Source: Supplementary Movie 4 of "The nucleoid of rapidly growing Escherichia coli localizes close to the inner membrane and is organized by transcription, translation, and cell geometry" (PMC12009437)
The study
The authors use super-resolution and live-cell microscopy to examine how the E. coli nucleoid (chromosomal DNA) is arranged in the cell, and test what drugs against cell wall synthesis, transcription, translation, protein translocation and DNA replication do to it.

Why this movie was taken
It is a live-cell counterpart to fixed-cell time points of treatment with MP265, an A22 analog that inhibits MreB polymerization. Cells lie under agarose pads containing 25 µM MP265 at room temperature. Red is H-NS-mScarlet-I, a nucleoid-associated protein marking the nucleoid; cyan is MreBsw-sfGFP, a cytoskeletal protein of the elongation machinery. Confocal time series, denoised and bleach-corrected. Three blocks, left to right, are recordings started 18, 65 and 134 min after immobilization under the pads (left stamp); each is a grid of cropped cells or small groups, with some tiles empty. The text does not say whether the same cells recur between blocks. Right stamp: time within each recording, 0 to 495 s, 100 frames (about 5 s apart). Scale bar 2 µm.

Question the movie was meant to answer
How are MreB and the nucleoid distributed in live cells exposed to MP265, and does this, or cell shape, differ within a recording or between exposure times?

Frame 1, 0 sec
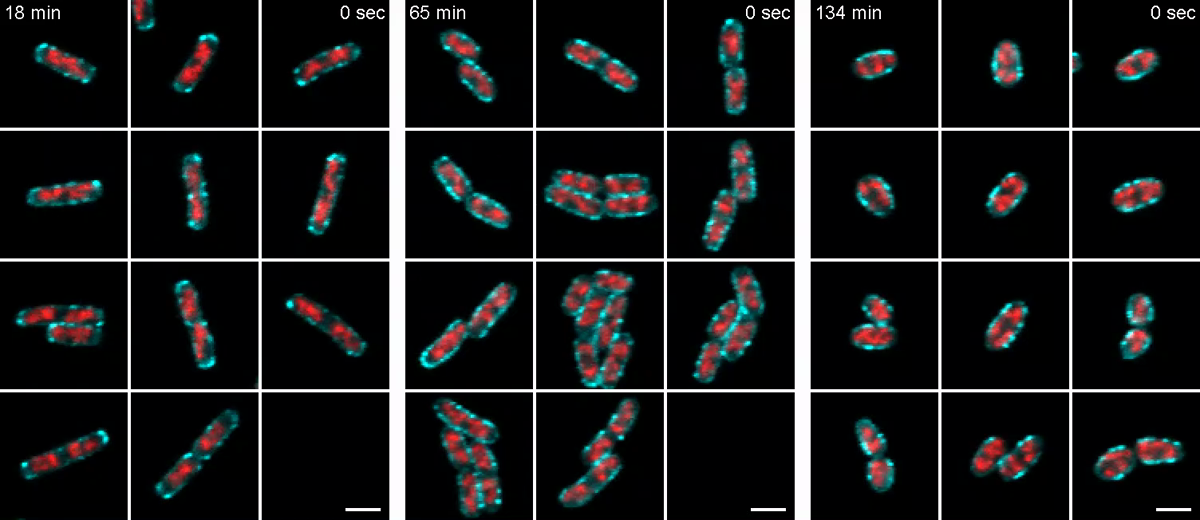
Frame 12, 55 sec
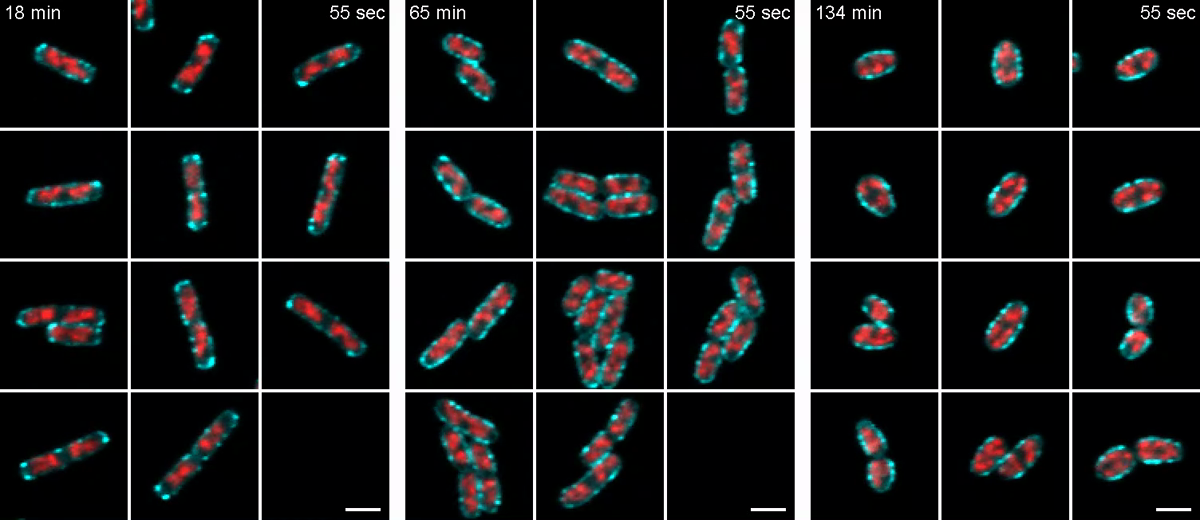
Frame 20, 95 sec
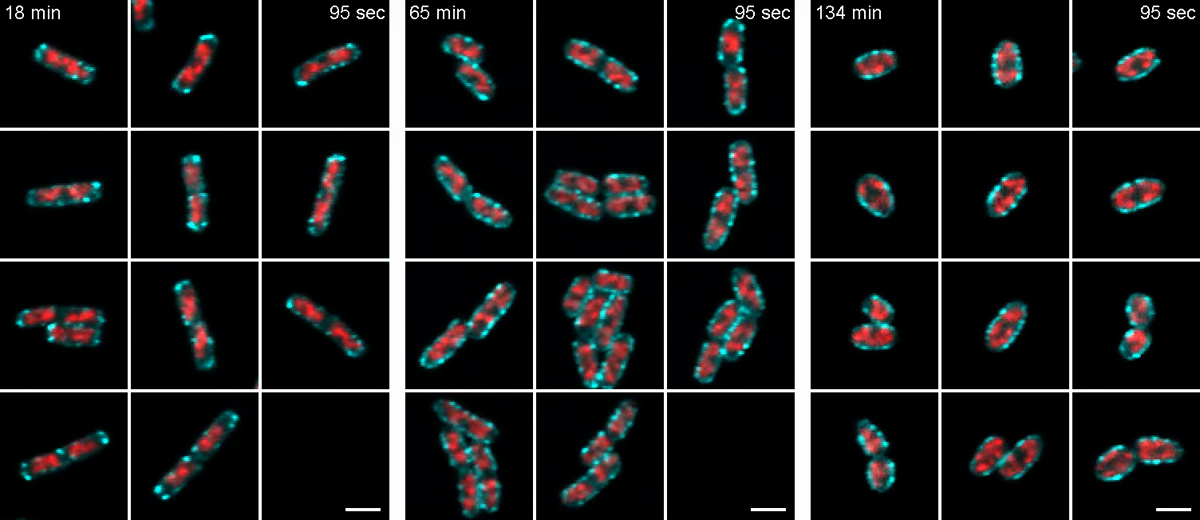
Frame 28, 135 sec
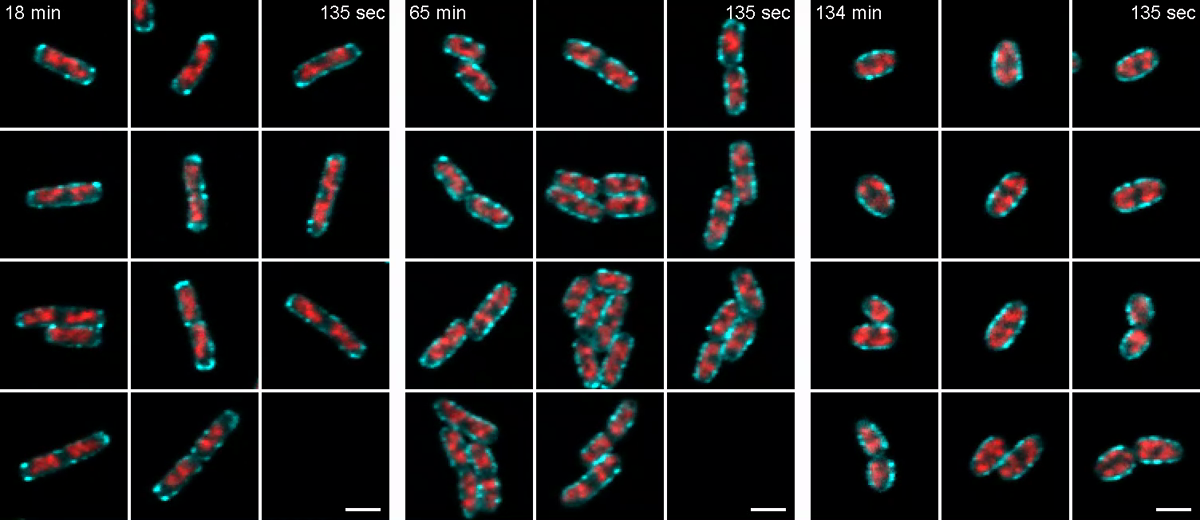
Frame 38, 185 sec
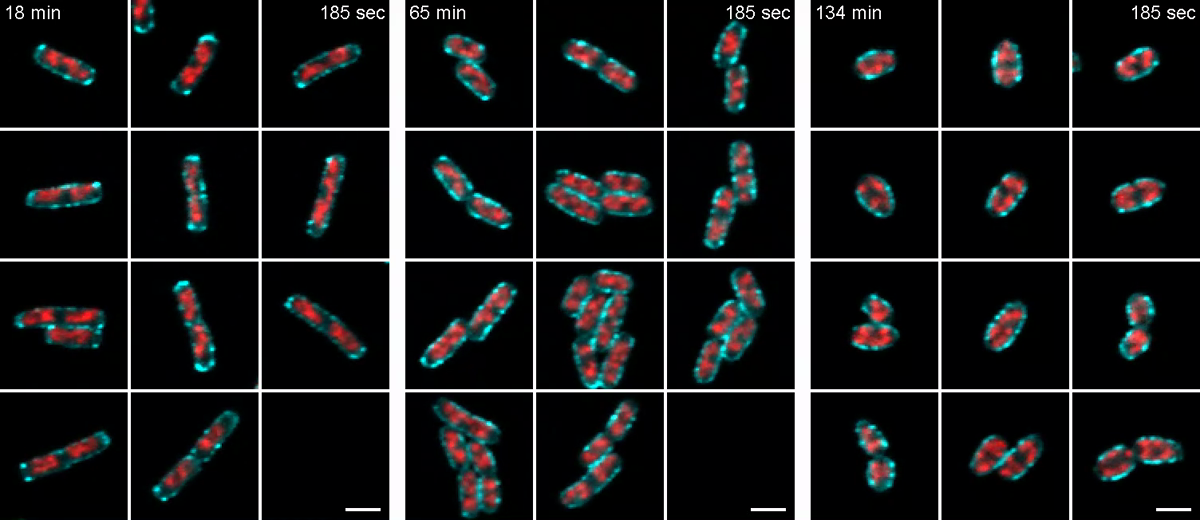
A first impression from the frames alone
MreB preference switches from poles in early-treated rods to sidewalls in late ovoids. Seen: many 18-min rods carry bright MreB caps beyond the ends of the H-NS signal, whereas the 134-min ovoids have MreB patches around the outline and dimmer ends (earlier measurement: pole/side ratio about 1.8 versus 0.7). Known: in untreated E. coli, assembled MreB avoids poles, and polar anionic lipids can bind disassembled MreB. The background explains neither why caps form early nor why they are missing later under the same drug. Inference, three options: disassembled MreB is first captured at poles and later reassembles or redistributes; the new poles made by division under the drug lack whatever captures MreB; or caps need DNA-free polar cytoplasm, which the compact ovoids lack. The third option predicts that cap brightness scales with the distance from nucleoid end to pole.

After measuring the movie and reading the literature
MreB caps cell poles early, leaves later
Soon after a drug stops the bacterial protein MreB from forming filaments, MreB piles up at the rod's ends, but in other cells filmed an hour or two later it is mostly on the side walls; the source paper already reports and plots this.

First, what cannot be said: no cell is followed from 18 to 134 min, and the tests of cause (FRAP, lipid mutants, lineages, a matched untreated pad) cannot be run here.

Untreated E. coli keep MreB on the side wall. The first reader saw MreB at the poles of rods 18 min into MP265 and at the side walls of ovoids at 134 min. That is there: in unsplit cells the pole/side ratio exceeds 1 in 10 of 10 early rods (median 1.72) and in 0 of 7 late ovoids (0.53). At 65 min 2 of 15 tracks exceed 1. An evenly labelled membrane gives 0.80-0.88, and untreated movie 2 gives 0.70, with 3 of 20 cells above 1.

The source paper already reports it. It describes polar foci that disappear with continued exposure, plots pole and cylinder intensity crossing at 20-30 min, and names Supplementary Movie 4 as the live counterpart. Fig. S5 shows the polar peaks in both replicates, Fig. S10 a flat untreated control and Fig. S14 the caps. The authors attribute caps to MreB monomers binding anionic lipids.

Of the reader's three explanations, capture then redistribution fits best, not decisively. If only new poles lacked caps, outer poles of 65-min doublets should keep them; 9 of 12 do not, 3 do, and inner poles are lower still. If caps needed DNA-free cytoplasm, they should follow the nucleoid gap; the trend is positive but weak (rho 0.27, p=0.25, 20 poles). The gap does shrink and cells do widen, so these remain contributors. Fading of caps within the early recording (9 of 10 cells) is not safe evidence, because late cells drift the opposite way toward uniform.

One measurement goes beyond what I found in the paper. Late patches do not move like untreated ones: with matched sampling, the 60-s correlation of the outline pattern is 0.59 in 7 ovoids, 0.66 in 10 early rods and 0.23 in 12 untreated cells, without overlap between ovoids and untreated. A second method agrees only modestly. So MreB in these ovoids is slow yet off the poles. The paper attributes normal avoidance to motion plus filament alignment; motion may be dispensable, but aggregates are not excluded, and the untreated movie is a different recording with a different nucleoid label. The nearest outside paper I opened shows reassembled MreB avoiding poles in misshapen cells after A22 washout.

Verdict: real, already in the source paper; mechanism only partly supported.

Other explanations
Option 2, new poles lack the capture factor (about 15% as main cause): predicts old poles keep caps; 9 of 12 outer poles at 65 min do not. In its favour: 3 of 12 do, and inner poles are lower (0.57 in 8 tracks v 0.77 in 14 outer tracks; inner ones partly hidden by contact). Pole age before drug is inferred, not seen. A contribution is not excluded.
Option 3, caps need DNA-free polar cytoplasm (about 15% as main cause): the gap is 0.66 um early v 0.29 um late, in its favour. Its own test is weak: Spearman 0.27, p=0.25 over 20 poles, within-pole median rho 0.27; at 134 min rho 0.48, p=0.08 over 14 poles. Positive in sign throughout, underpowered, so not excluded.
Width alone: at 18 min wider cells have weaker caps (rho -0.62, p=0.054, 10 cells), at 134 min none (-0.07, 7 cells). Width, time and DNA gap change together and cannot be separated.
Tilt, focus or outline geometry (under 5%): simulation gives 0.80-0.88, but only a 10-degree tilt was simulated and there is no z-stack.
Drug loss on the pad with MreB recovery (about 15%, overlaps the main reading): authors allow partial inactivation; patches stay slow and later blocks are wider (24 v 32 px); the liquid cultures also lose caps.
Example-cell selection: possible in the movie; the fixed averages use 125-231 cells.

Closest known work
PMC12009437 (source, opened): same drug, same fusion, same order of events, quantified in fixed cells and stated for this very movie. Left as new: only live-cell ratios and the slow late patches.
Kawazura et al. 2017 (not found in the open collection, not opened; described in PMC7719821, opened, a check, and in the source): anionic lipids exclude assembled MreB from poles and bind disassembled MreB; cited by the source for the same decline.
PMC6052060 (nearest opened paper outside the source): after A22 washout MreB reassembles in minutes and avoids poles in misshapen cells, as it does in mecillinam-treated cells; differs in that the A22 was removed, and patch motion in continued drug is not addressed in the passages read.
PMC6526709 (opened): 2 h of A22 in intracellular Shigella gives diffuse cytosolic MreB; no early caps described.

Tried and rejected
Geometry and 10-degree tilt: 0.80-0.88, not 1.7. Saturation: 2-4%, small. Split tracks: repeated on unsplit cells, same answer. Within-recording fading as biology: withdrawn, because late cells drift the other way. Pole age as sole cause: 9 of 12 outer poles at 65 min are below 1, but 3 are not. Mobility: the first test mixed pixel sizes and had badly registered untreated tiles; a check matched sampling and dropped unstable masks, and no 134-min cell overlaps an untreated one. A window test agrees only modestly (134 min 0.90, 18 min 0.83, movie 3 0.76, movie 2 0.67), and one movie 3 tile (0.78) overlaps an 18-min tile (0.77). Dense 65-min clusters skipped.

